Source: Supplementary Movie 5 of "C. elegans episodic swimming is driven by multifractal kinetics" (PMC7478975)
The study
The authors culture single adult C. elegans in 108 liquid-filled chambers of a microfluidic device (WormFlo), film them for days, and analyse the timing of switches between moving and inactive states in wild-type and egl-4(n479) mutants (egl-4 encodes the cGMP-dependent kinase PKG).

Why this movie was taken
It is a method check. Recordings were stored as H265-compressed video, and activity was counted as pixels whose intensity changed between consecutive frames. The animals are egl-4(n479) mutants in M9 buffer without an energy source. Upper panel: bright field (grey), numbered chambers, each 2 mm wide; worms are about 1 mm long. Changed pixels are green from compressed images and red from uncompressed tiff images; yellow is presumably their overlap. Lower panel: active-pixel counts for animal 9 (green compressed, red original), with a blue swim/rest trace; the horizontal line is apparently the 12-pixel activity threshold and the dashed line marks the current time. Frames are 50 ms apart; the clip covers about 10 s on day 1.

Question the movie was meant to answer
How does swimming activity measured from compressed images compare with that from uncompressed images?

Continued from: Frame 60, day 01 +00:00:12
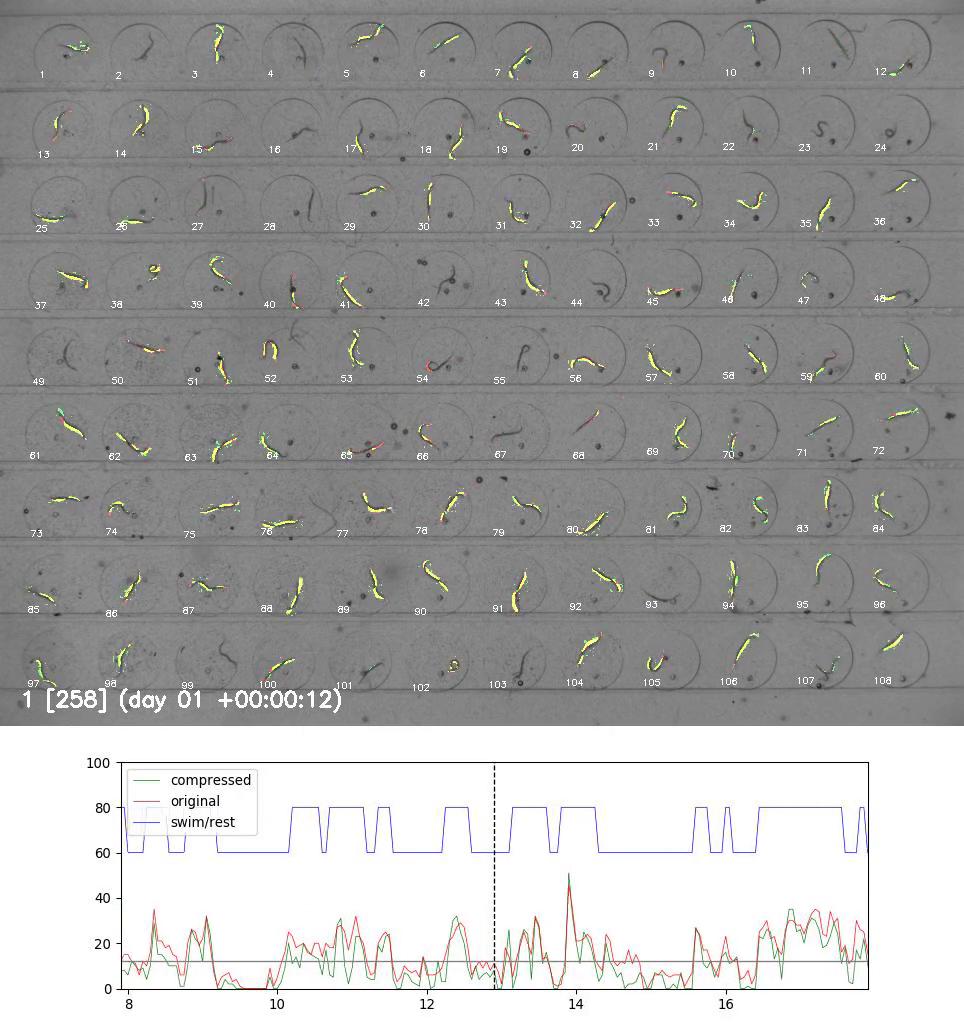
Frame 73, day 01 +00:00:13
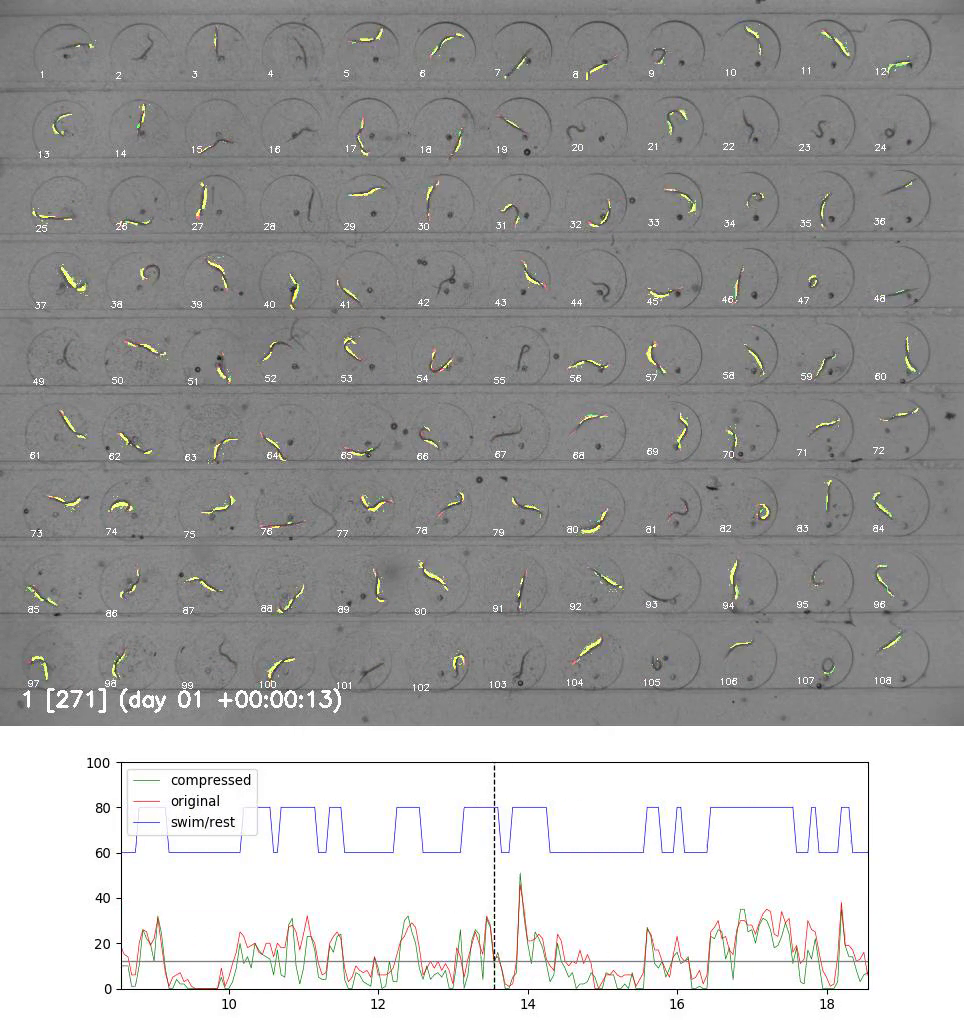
Quiet worms recruit movement while others fold up, so motor drive keeps rising and falling separately in each animal. Worms 11 and 27 go from unmarked to active along most of the body, showing that 27's stillness was only a lull, and worm 54 opens from a loop into a moving U. Worm 87 forms a U and then unwinds it within about 0.4 s, probably as contraction on one side gives way to the other.

Worm 105 closes back into a nearly still coil, so its opening did not become sustained swimming. Worm 107 also coils, while 102 expands its ring. Worm 47 tightens into a moving ring marked in both image types, so it is not a paused animal.

Worm 10 has a burst lasting about 0.5 s. The compressed count jumps above the original near 13.1 s, perhaps because coding released withheld changes together. Worm 9 bends for about 0.4 s and its hook closes into a loop. Worms 2, 28 and 93 remain still, but 23 begins to open its tight S with almost no marks: its muscles are changing length too slowly to register over 50 ms.

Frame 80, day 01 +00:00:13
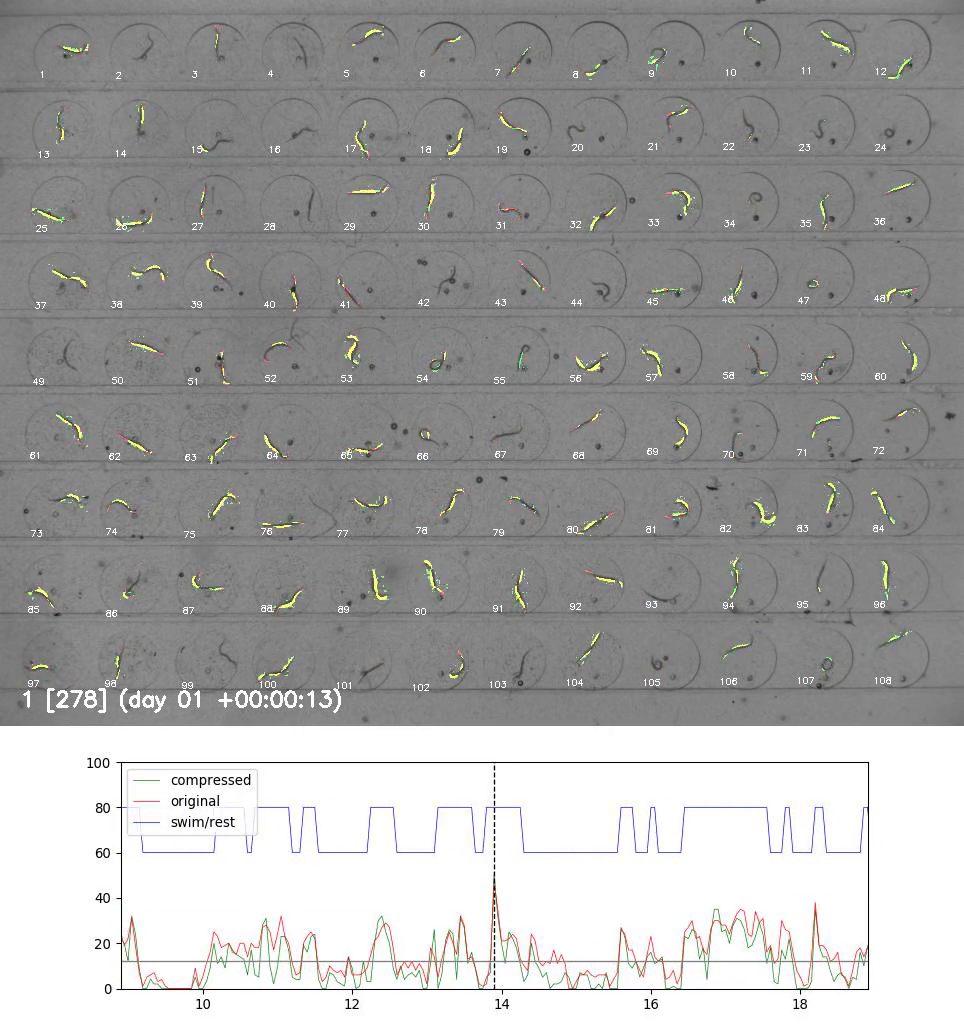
Coiled worms release into whole-body movement again, probably as contraction relaxes on the bent side and opposing muscles take over. Worm 102's ring opens to nearly straight within about 0.2 s, then curves into a new hook, while 38 and 82 also uncoil. Worm 95 moves for only about 0.3 s: its quiet arc straightens, then nearly stops, so its motor drive failed to sustain a stroke. Worm 90 bends sharply and unwinds again, continuing its rhythm.

Other animals go the opposite way: 54 and 66 curl into small rings, and 34 and 70 lose movement. Worm 105 remains coiled apart from a slight twitch, and 2, 28 and 93 stay still. Worm 23 keeps opening its S almost unmarked, so an unmarked worm is not always motionless.

Worm 10 jerks out of a hooked posture after a lull of about 0.15 s, with both counts jumping from near zero to 45–50 at 13.9 s. Their agreement indicates real, abrupt movement, probably a brief muscle burst, with compression slightly inflating it. Worm 9's loop only begins to open. Worm 31 shows the reverse error: it changes posture but is now marked only in uncompressed images.

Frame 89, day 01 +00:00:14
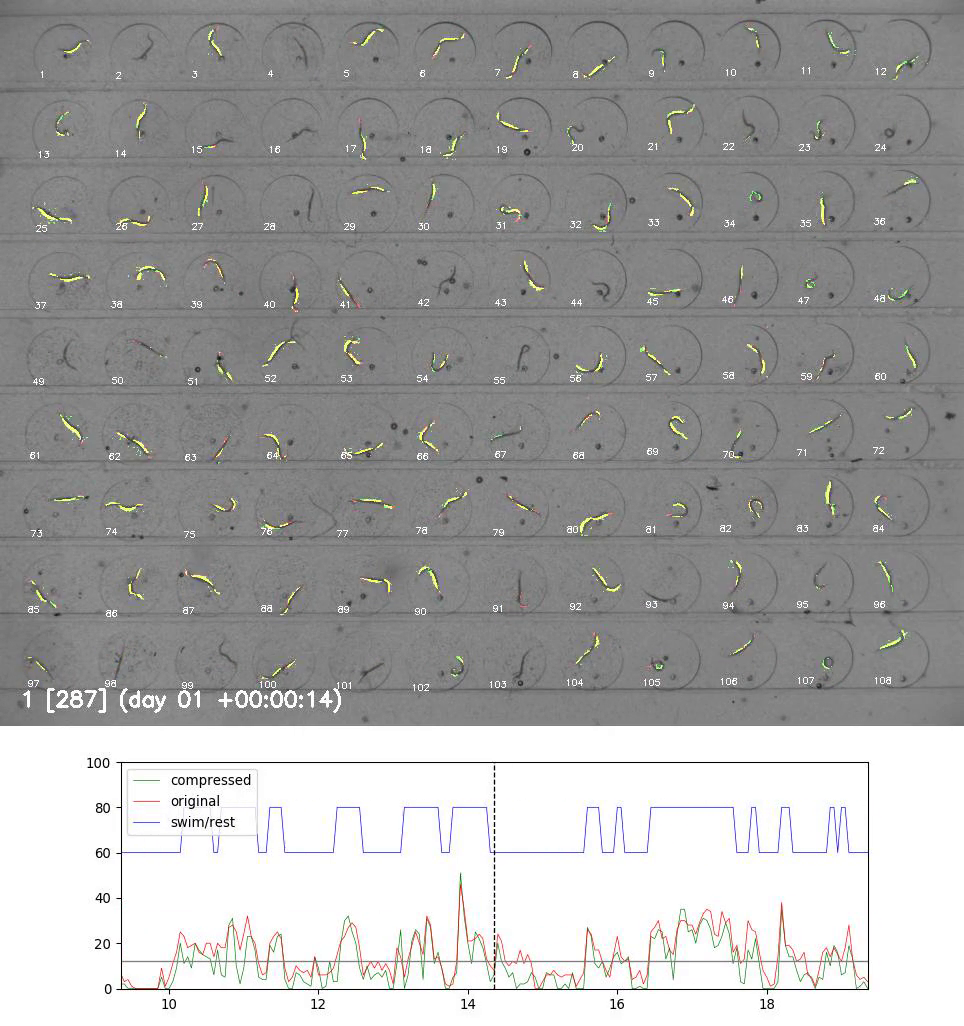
Worms 54 and 66 open their loops into a U and a moving V within about 0.45 s, so their curling was a temporary posture. Worm 82 instead closes from an arc into a loop. Worm 92 hooks one end of its straight body, probably as contraction builds on one side, and 90 straightens and then arches again, continuing its strokes.

Activity fades in 50, 91 and 98. Worm 91 slows over several frames to a straight body marked almost only in uncompressed images, so its motor drive weakens rather than stopping at once. Worm 55 has kept one hooked posture throughout, so a passing compressed-only mark on it was probably false. Worm 105 stirs for about 0.3 s inside its coil without opening. Worms 2, 28 and 93 stay still. Worm 23 unfolds faster from its S towards a J, with marks first in compressed images and then in both, so its movement is real.

Worm 9 uncoils from a loop into a hook. Worm 10's counts fall near 14.3 s and then rebound while it is scored as resting; that score closely matches whether the compressed count, averaged over about 0.25 s, exceeds threshold, so brief rebounds are smoothed away.

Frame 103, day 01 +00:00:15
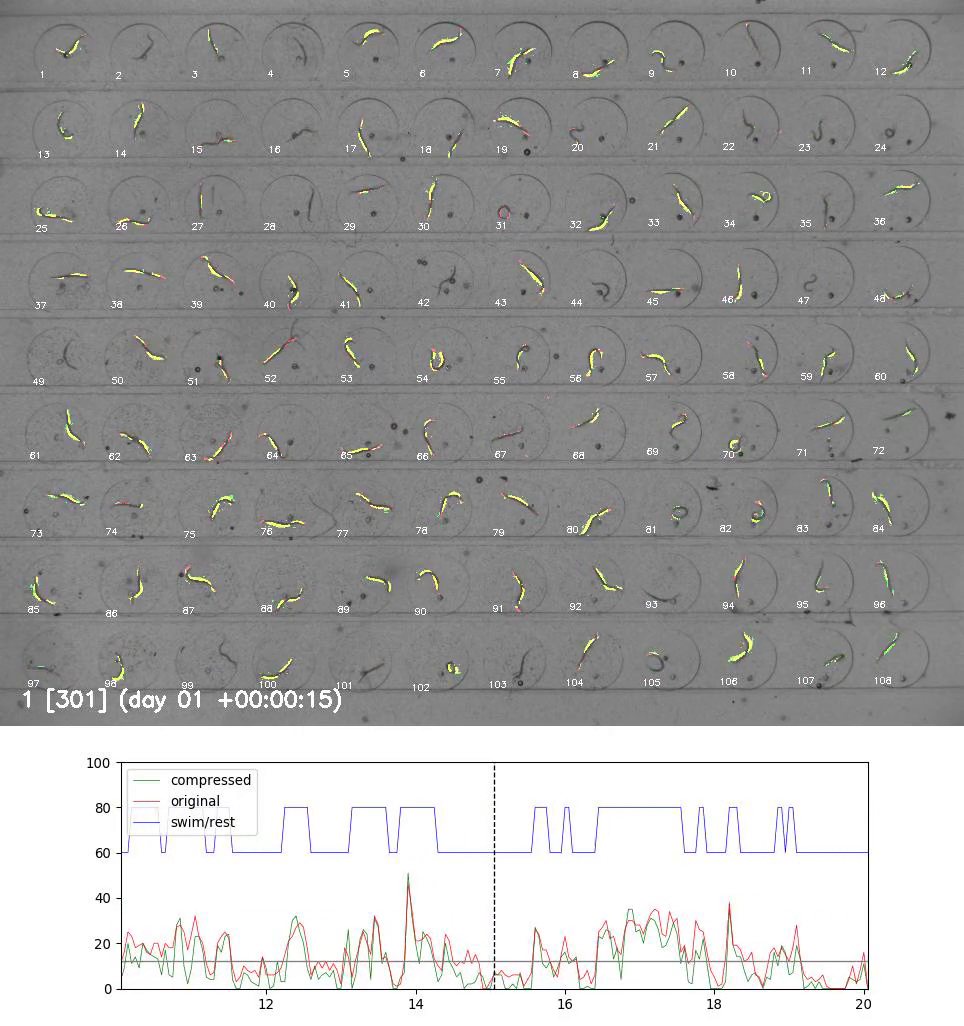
Worm 55 switches on: after about 4.8 s in one hooked posture it starts to bend along its straight part near 14.75 s and keeps moving. This is the clearest exit here from a pause much longer than a beat, and it shows that such stillness can be a reversible state rather than injury.

Worms 90 and 92 each complete about one full stroke in 0.7 s: both straighten, bend the opposite way, then return close to their starting curve. That is about 1.4 beats per second, suggesting steady alternation between the muscles of opposite sides, probably coordinated by motor neurons and stretch feedback. Worms 50, 91 and 98 are active again, so their fading was a short lull. Worm 105 gets further than its latest twitches, opening into a hook, then closes into a nearly still ring, so its drive again fails to sustain swimming. Worm 107 uncoils, while 35 and 47 lose movement. Worms 2, 28 and 93 stay still, and 23 slows as a J.

Worm 10 winds down: its uncompressed count lingers near threshold while the compressed count stays mostly below, then both approach zero by 15 s as its body lies nearly straight. Weak bending therefore went uncounted. Worm 9, by contrast, starts bending its hook again.

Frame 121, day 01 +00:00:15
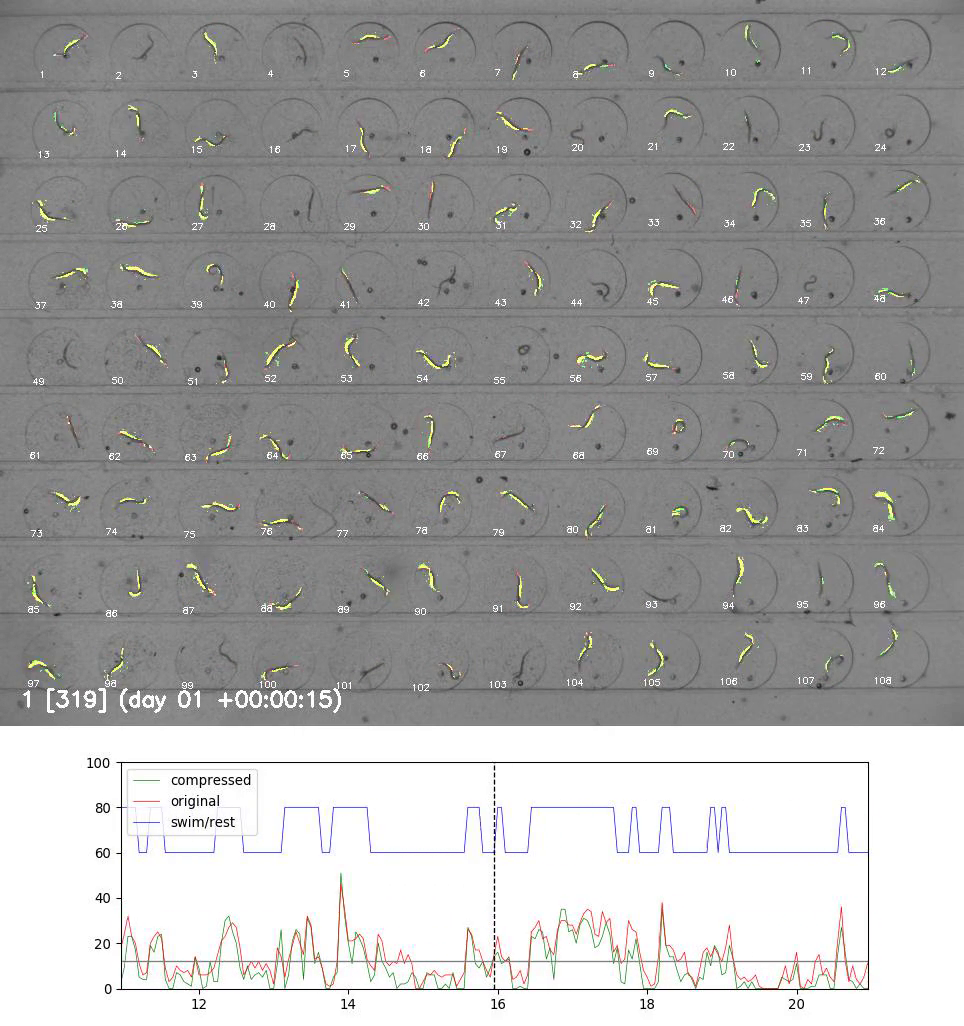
Worm 105 finally breaks out: its nearly still ring opens within about 0.3 s, straightens, then bends along most of its body, and it is still moving at the end. After several failed attempts, its motor drive has probably recruited enough of the body for a swimming stroke, though one stroke does not yet make a bout. Worm 55 does the opposite: after about a second of movement it folds into a compact coil and stops, so its active spell was brief. Worms 31, 54 and 82 uncoil, and 10, 35 and 97 become active.

Worm 90 straightens, bends the opposite way and returns to an arch in about 0.9 s, so its rhythm persists, perhaps slightly slower. Worms 2, 28 and 93 stay still, and 23 barely changes its J; 47 now holds its curled posture almost without marks.

Worm 10 stays weakly active until about 15.6 s, when both counts jump together to about 27, fall, then rebound, so compression preserves its onset. Worm 9 happens to move strongly at nearly the same time, leaving its hook for a more open curve, but then stops while worm 10 continues.

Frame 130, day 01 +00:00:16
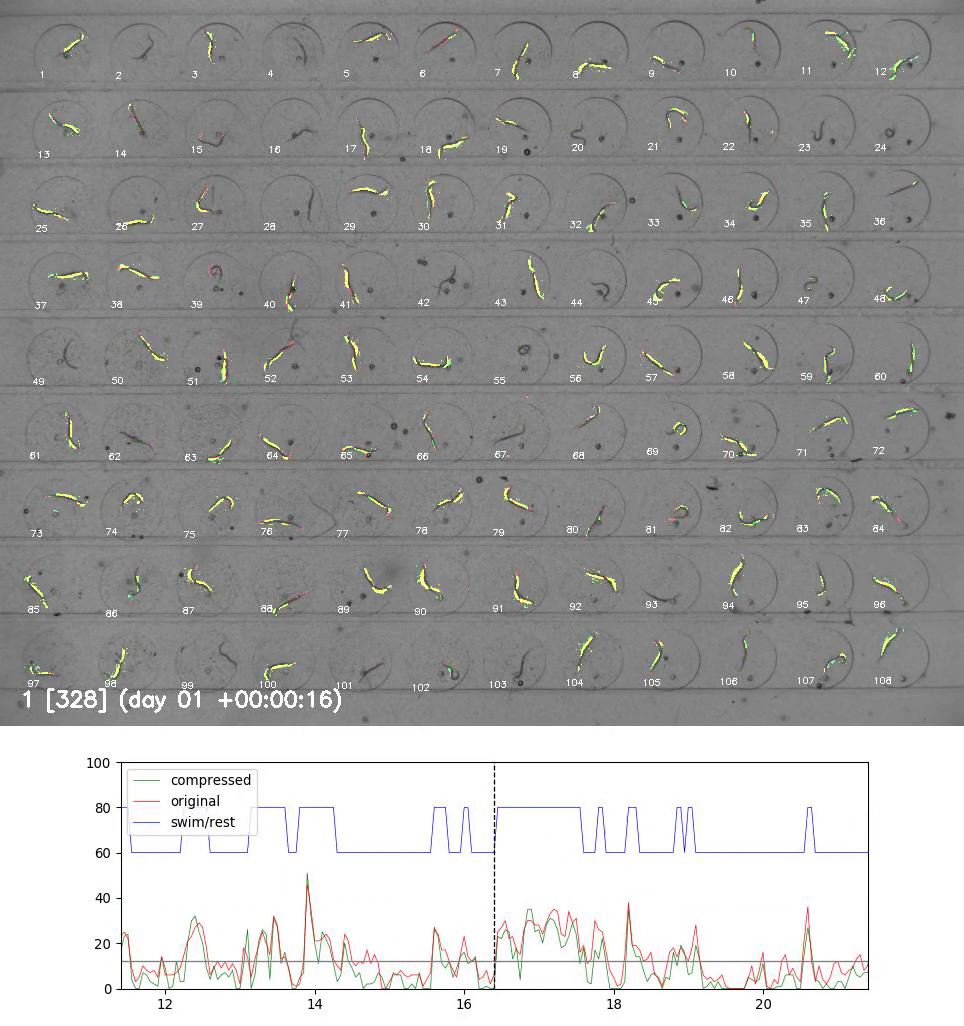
Worm 105's breakout now continues past its first stroke: its bend straightens within about 0.2 s, then a new hook forms at one end while most of the body still moves, so motor drive is probably sustaining a bout. Worms 90 and 92 both pass through nearly straight and bend the opposite way in about 0.4 s, matching the slightly slow rhythm seen earlier, while 89 builds a deep bend from a nearly straight body.

Worms 41 and 61 go from weakly marked to moving along much of their bodies, and 70 opens from its coil into active movement. Activity fades in 14, 15, 39 and 68, while 102 stays hooked with little motion, though these changes are too brief to call quiescence. Worms 2, 28, 55 and 93 remain still, and 23 keeps its J.

Worm 10 makes a brief burst near 16.0 s, weaker in the compressed count, then pauses for about 0.2 s. At 16.4 s both counts start rising together; the trace ahead shows a bout of over a second, so compression keeps its onset. Worm 9 separately moves from about 16.25 s, straightening out of its curve.

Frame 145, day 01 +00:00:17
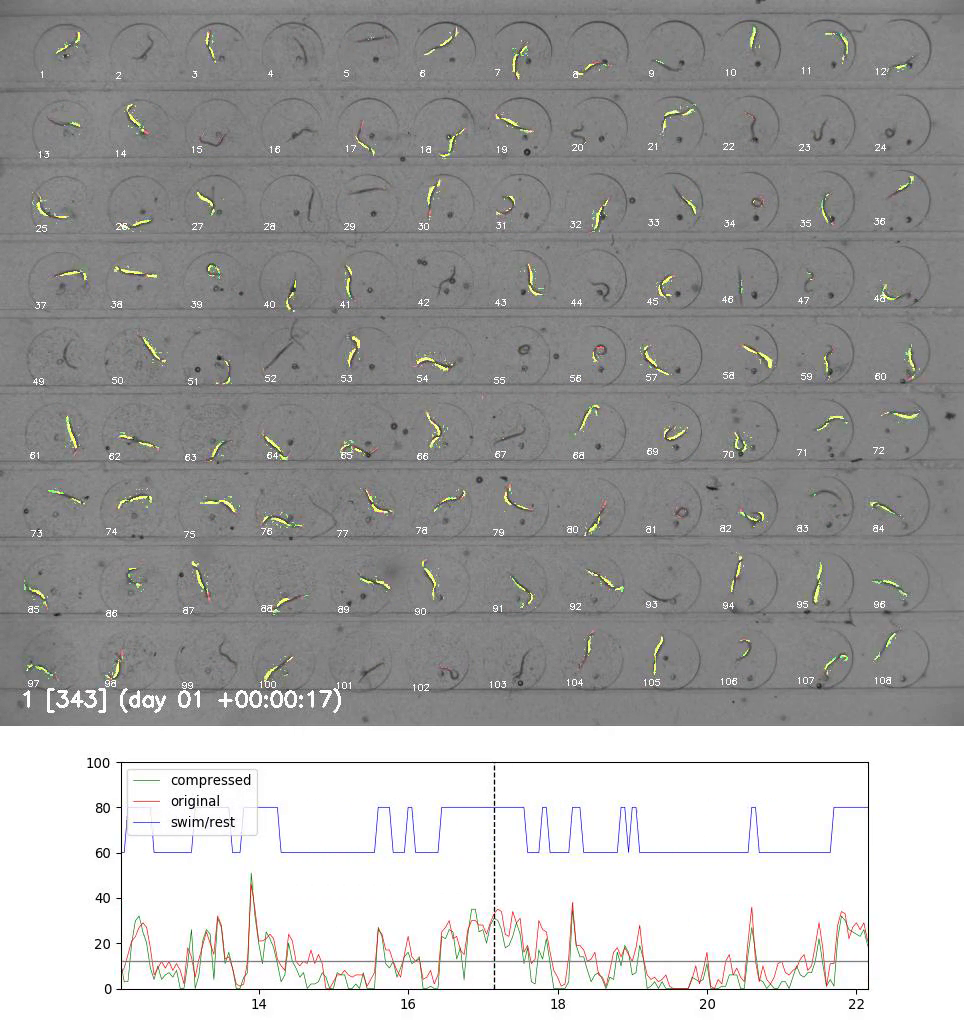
Worm 105 sustains its bout: it is still moving along most of its body in a much straighter posture, so its motor drive now supports more than an isolated stroke. Worm 91 straightens from one curve, slows, then bends the opposite way, while 89 straightens, bends and unwinds again, probably as contraction alternates between opposing muscles.

Activity switches on in 14, 39, 62 and 68, so the fading in 14, 39 and 68 was only a lull. It switches off in 5, 29, 52 and 83. Worms 34 and 56 close into rings and 81 tightens, whereas 102 stirs only briefly. Worms 2, 28, 55 and 93 hold their postures and 23 eases its J only slightly, so individual animals still switch independently.

Worm 10 is in its longest bout so far, with both counts near 30 at 17.15 s and marks along much of its body, while its neighbour 9 rests for about 0.7 s. Compression preserves this bout, apart from a brief dip near 16.75 s.

